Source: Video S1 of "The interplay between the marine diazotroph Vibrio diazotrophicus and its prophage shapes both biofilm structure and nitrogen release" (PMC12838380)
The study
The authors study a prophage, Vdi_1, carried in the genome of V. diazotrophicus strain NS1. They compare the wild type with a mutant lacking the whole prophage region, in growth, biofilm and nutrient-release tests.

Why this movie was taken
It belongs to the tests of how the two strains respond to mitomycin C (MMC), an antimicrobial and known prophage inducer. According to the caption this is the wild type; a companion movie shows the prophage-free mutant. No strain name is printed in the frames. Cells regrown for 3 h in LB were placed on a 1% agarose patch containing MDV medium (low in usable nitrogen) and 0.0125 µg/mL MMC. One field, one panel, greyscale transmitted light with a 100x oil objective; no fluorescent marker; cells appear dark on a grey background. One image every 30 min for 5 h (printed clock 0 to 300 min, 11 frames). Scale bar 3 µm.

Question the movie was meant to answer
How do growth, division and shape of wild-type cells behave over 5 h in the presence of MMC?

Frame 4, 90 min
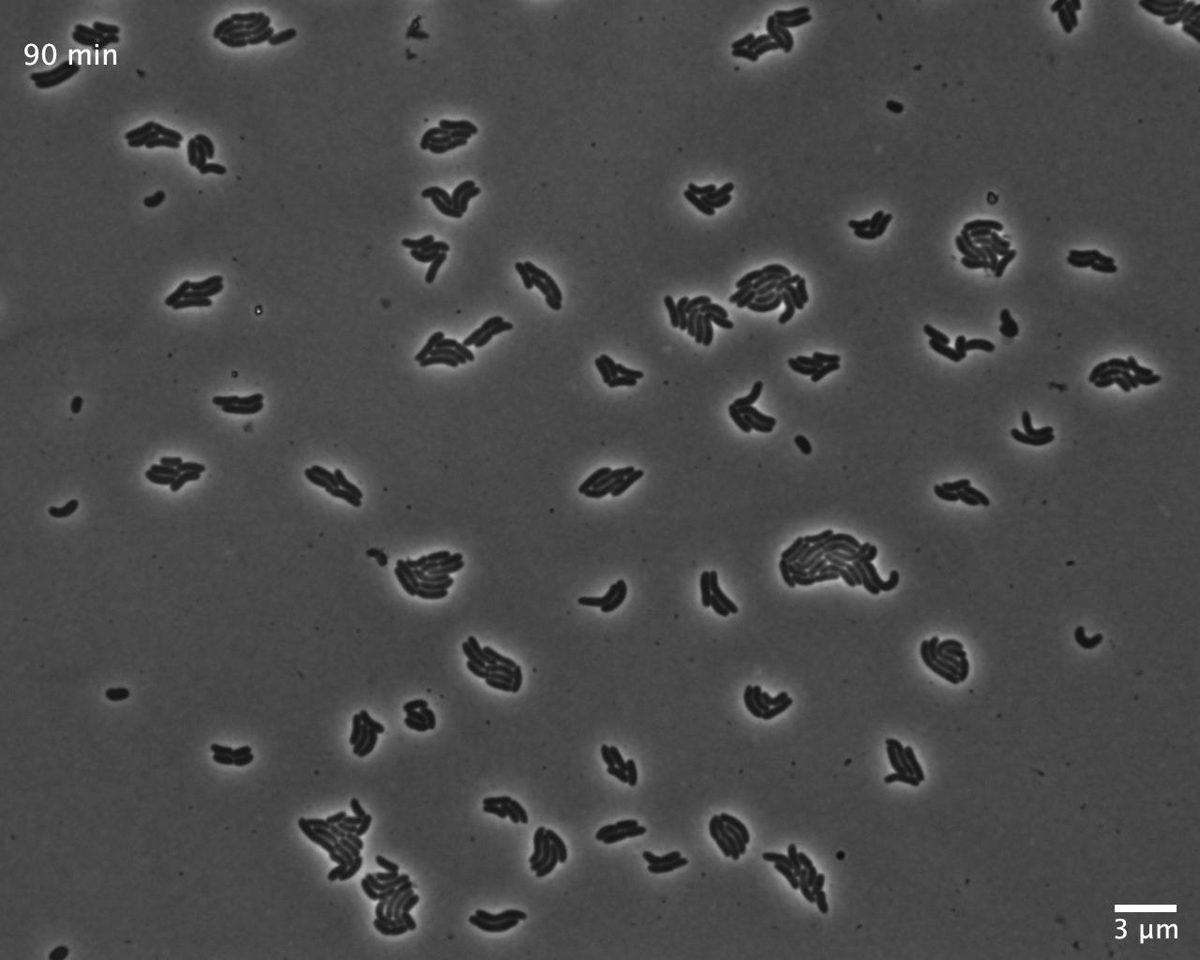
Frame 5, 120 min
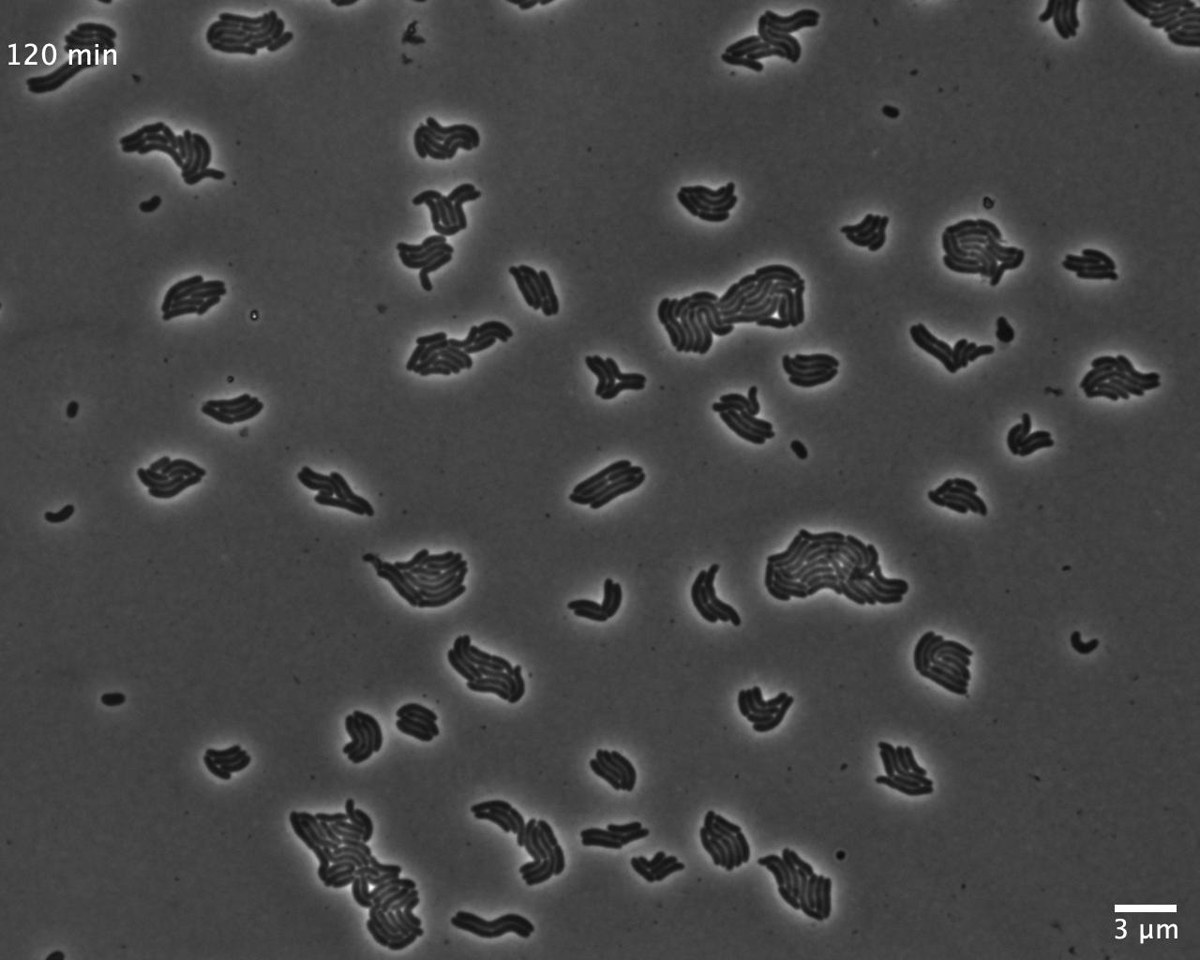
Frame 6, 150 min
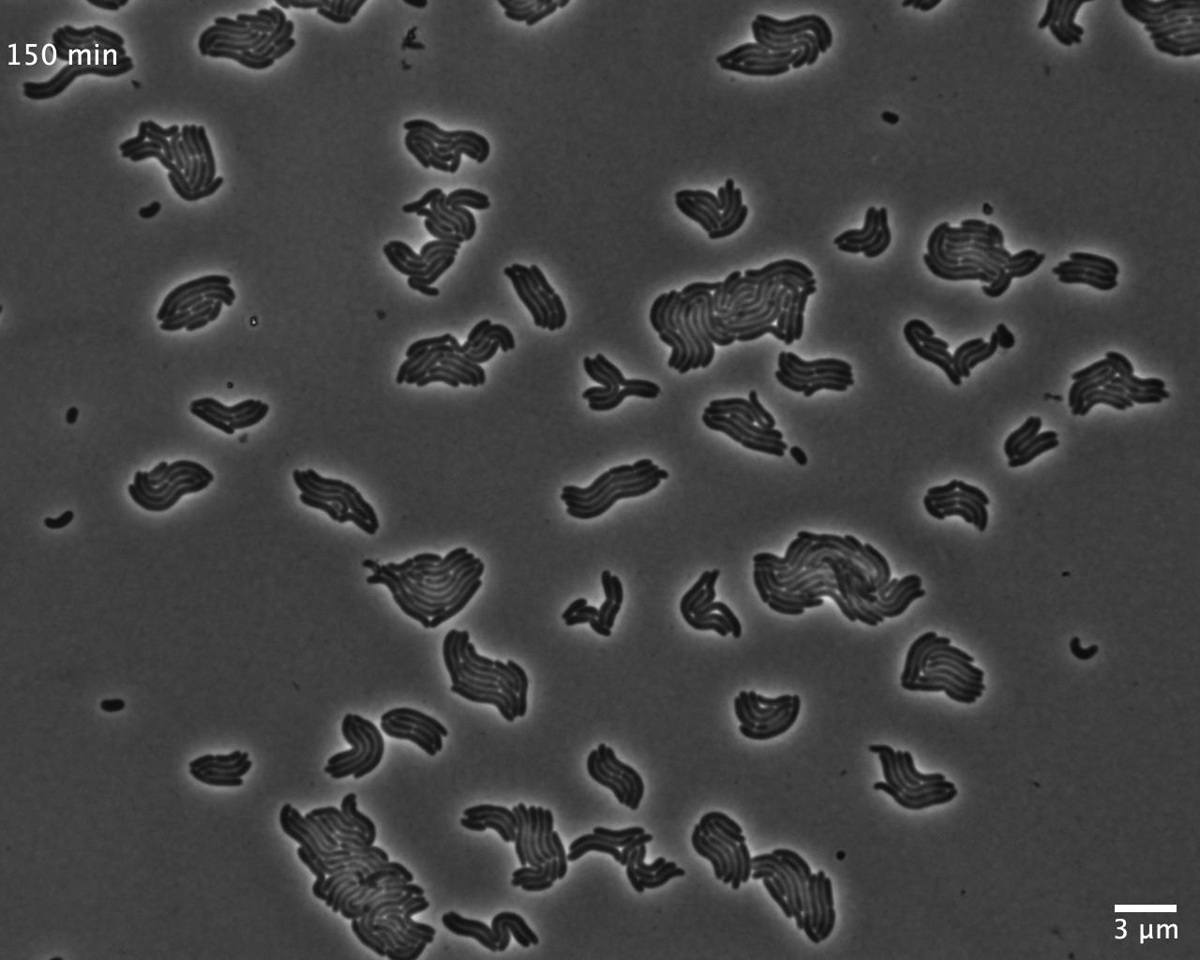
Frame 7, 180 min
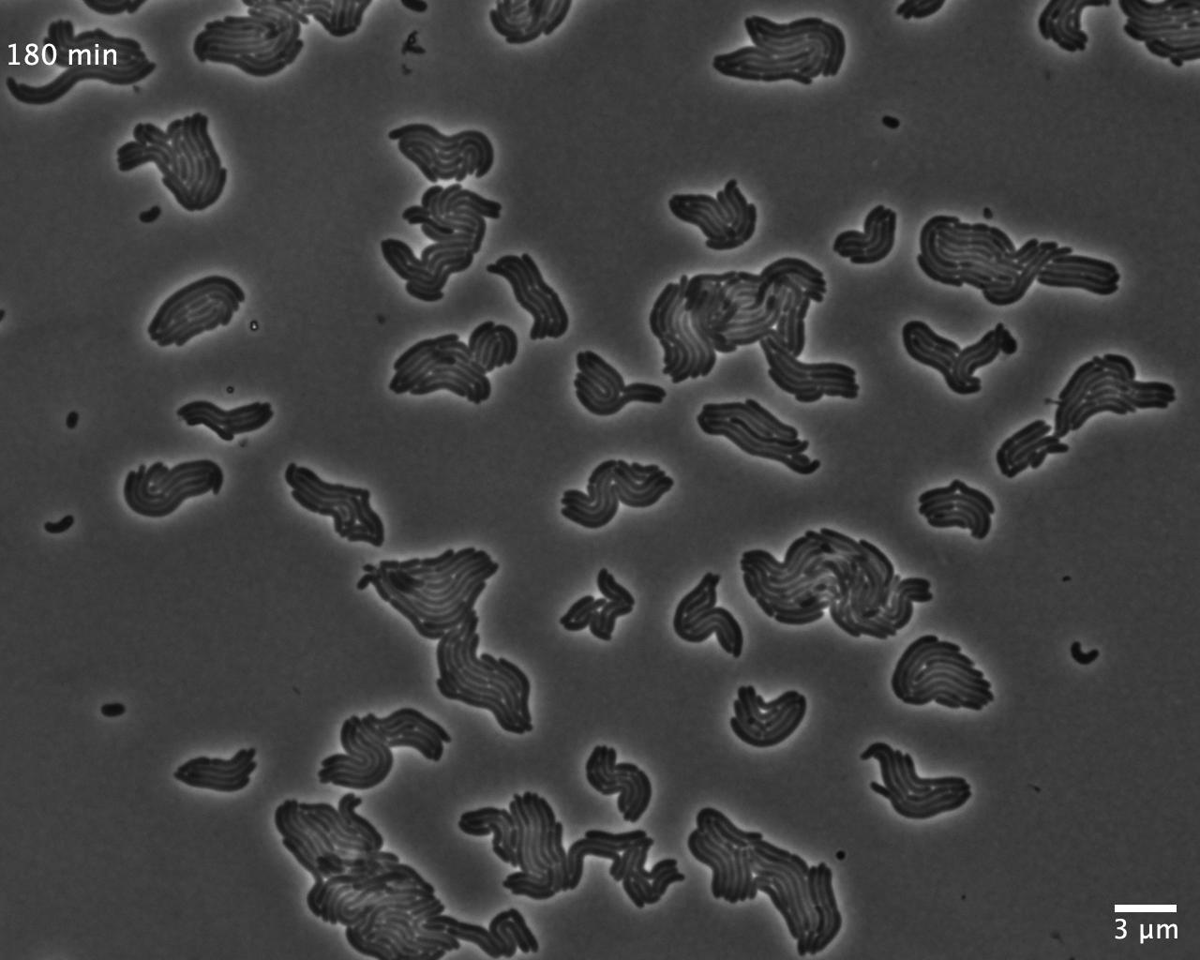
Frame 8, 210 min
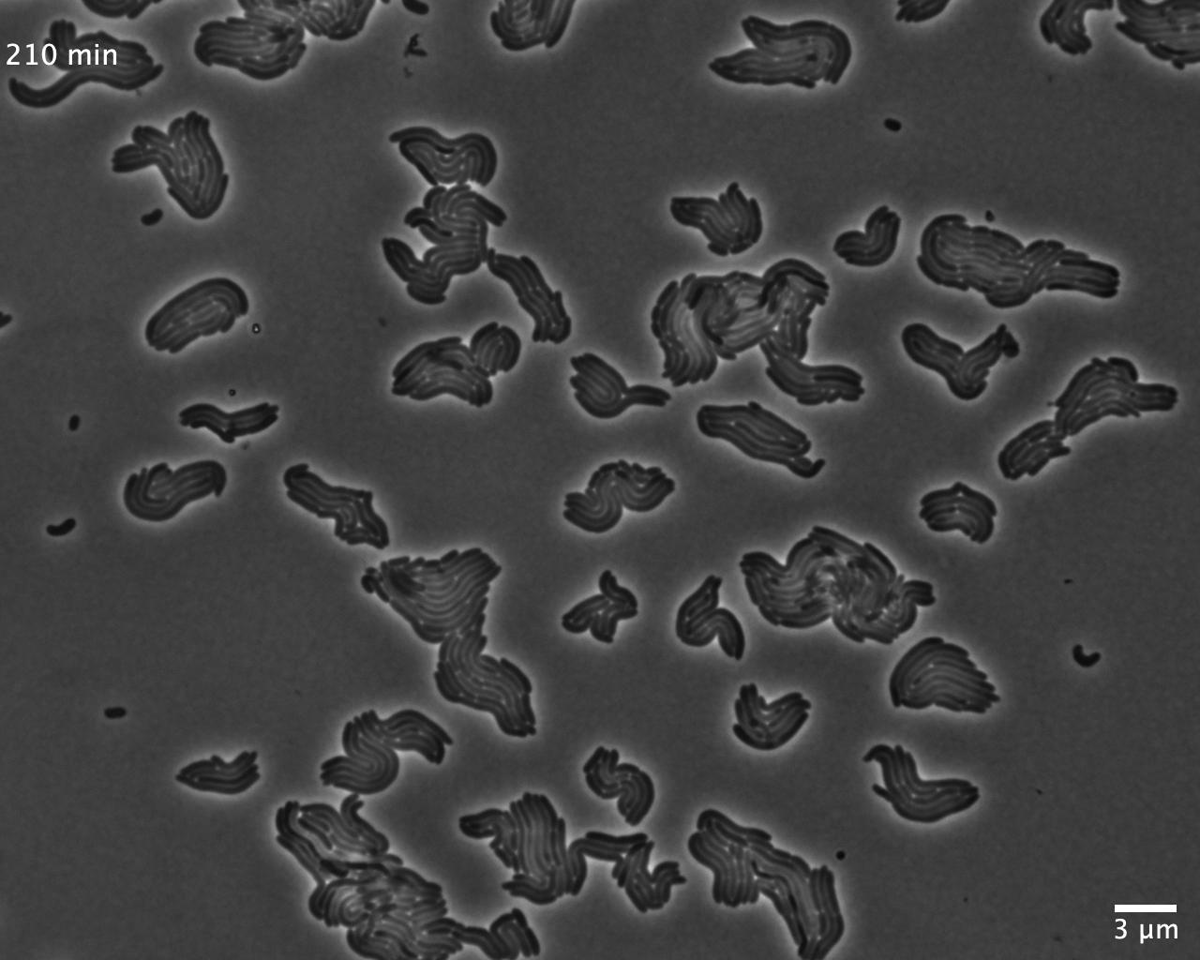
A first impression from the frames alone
Rods outgrow division in the wild type under low mitomycin C, with a late onset (from 120 min). Frames: after about an hour of rapid growth and division, rods lengthen to about 4-5 µm between 120 and 180 min with few visible new septa, and remain long at 210 min. From the notes: prophage-free cells under the same drug stay near 2 µm. Established: SOS division inhibitors and some phage products (such as lambda Kil) block FtsZ rings. Inference: Vdi_1 may add to or prolong a division delay without mass lysis, an outcome between silent lysogeny and full induction. Hidden septa and single-field sampling are the main alternatives.

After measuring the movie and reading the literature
Virus-carrying bacteria grow long under low-dose mitomycin C
In one filmed field, at least 9 of 21 colonies of bacteria carrying a dormant virus contained rods stretched to about twice their usual length or more under a little DNA-damaging drug, against 0 clear cases in 22 virus-free colonies whose images are harder to read; the paper already says this, and the cause is untested.

The tests that would settle the claim are missing: no movie without mitomycin C, no replicate field, no septum stain and no phage reporter. Two automated length measures did not help: one shows a rise only at a permissive threshold, the other shows neither a rise nor a strain difference but misplaced its marks. What follows rests on hand traces and an unblinded eye count.

Some wild-type rods do outgrow division. At clock 150 min, 9 of 21 colonies have a clear, notch-free rod of at least 3 µm; 9 more are ambiguous and 3 have none. At 60 min it is 0 of 24, with one ambiguous. Of 10 usable traces at 150 min, 3 are smooth and 3.3-5.0 µm, 1 is long but notched, and 6 are 1.7-2.5 µm; nine cells at 60 min were 1.0-1.7 µm. So the first reader's 4-5 µm is a tail, and "most colonies" is not shown. In the S-shaped bundle lengthening starts between 90 and 120 min.

In the prophage-free movie 0 of 22 colonies are clear and 4 ambiguous; 7 of 7 traced cells are 1.2-2.0 µm. Among five mutant colonies of comparable size none is clear. That movie is clipped to black, so absence is weaker than the numbers suggest.

Growth also differs. Mutant colonies slow after 120 min, while wild-type colonies go on to 180-210 min. The strains grow almost alike in LB without the drug, which speaks against a built-in difference but does not test the patch. Six of six tracked wild-type colonies hardly grow between clock 60 and 90, so growth paused or a frame was late; the onset time is therefore uncertain.

A DNA-damage division delay strengthened by the prophage is my best guess. E. coli lysogens filament more than their prophage-free parent, mostly in the first hour. Against it, Vibrio natriegens elongates alike with and without prophages, and the Vdi_1 map labels no division inhibitor. Mechanism is untested.

Wild-type area stays flat from 210 to 300 min, so there is no visible mass lysis; rare lysis would be missed, and late division was seen in one colony only.

The paper already states that wild-type cells elongate and mutant cells do not. The figures viewed plot no cell length. What is left as new is small: counts, timing and the lack of visible mass lysis.

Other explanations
1. Growth or patch difference, not the phage (about 30%). For: mutant colonies slow after 120 min, wild-type ones grow on to about 180-210 min; faster-growing rods are longer (established knowledge); separate patches. Against: the two strains grow almost alike in LB without MMC (Fig. S6A) and, in LB with MMC, until about 200 min, though neither is the MDV patch; 0 of 5 mutant colonies of comparable area have a clear long rod; long and 1.7-µm rods share a colony.
2. Hidden septa or end-to-end short cells (about 15% as the whole explanation). For: 9 of 21 wild-type colonies are ambiguous; the S-bundle top row is notched; young septa are invisible in phase contrast. Against: 3 traced rods are smooth over 3.3-5.0 µm.
3. Host SOS equal in both strains, the contrast made by sampling or clipping; overlaps with 1. For: V. natriegens, clipping. Against: the 0 of 22.
4. Clock irregularity, affects onset only. Tracked wild-type colonies grow just 12-22% between clock 60 and 90 (6 of 6), the frame shift is small and both frames are brightest: frame 3 may be later than printed, or growth paused.

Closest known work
PMC12838380 (source, opened in passages): same movies, same statement of elongation in wild type but not mutant; no lengths or timing found in passages read.
PMC6968986 (opened, results read): nearest other paper. E. coli in MMC: more than 2-fold (lambda) and 2.5-fold (32, 933W) more elongated cells than the prophage-free strain in the first hour, smaller difference later. Same effect; differs in host, phages, 1 µg/mL MMC and culture lysis from about 3 h.
PMC6696956 (opened in passages): V. natriegens wild type and prophage-free strain elongate similarly in MMC, ascribed to SOS. Same genus and live imaging; opposite on prophage dependence.
PMC12482147 (opened in passages): KilR expressed from a plasmid filaments E. coli.
PMC3961180 (abstract only): lambda Kil blocks FtsZ rings.
PMC5963079 (abstract only): V. cholerae SOS regulon under MMC.
Left as new: only the counts, the onset at 90-120 min on the printed clock, and flat area to 300 min.

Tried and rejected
Ridge segmentation: threshold-dependent, 40-56% of area used at 90-300 min, not valid across strains. Edge-notch spacing: null result, but marks missed cell ends and fell on bends. Traces V1, Sr3 and R1 set aside for bright peaks. The colony tally is by eye and unblinded; its ambiguous class is as large as its clear class in wild type. No duplicate frames. Lineage areas that jump after 180 min are mask splits or merges and were not used.

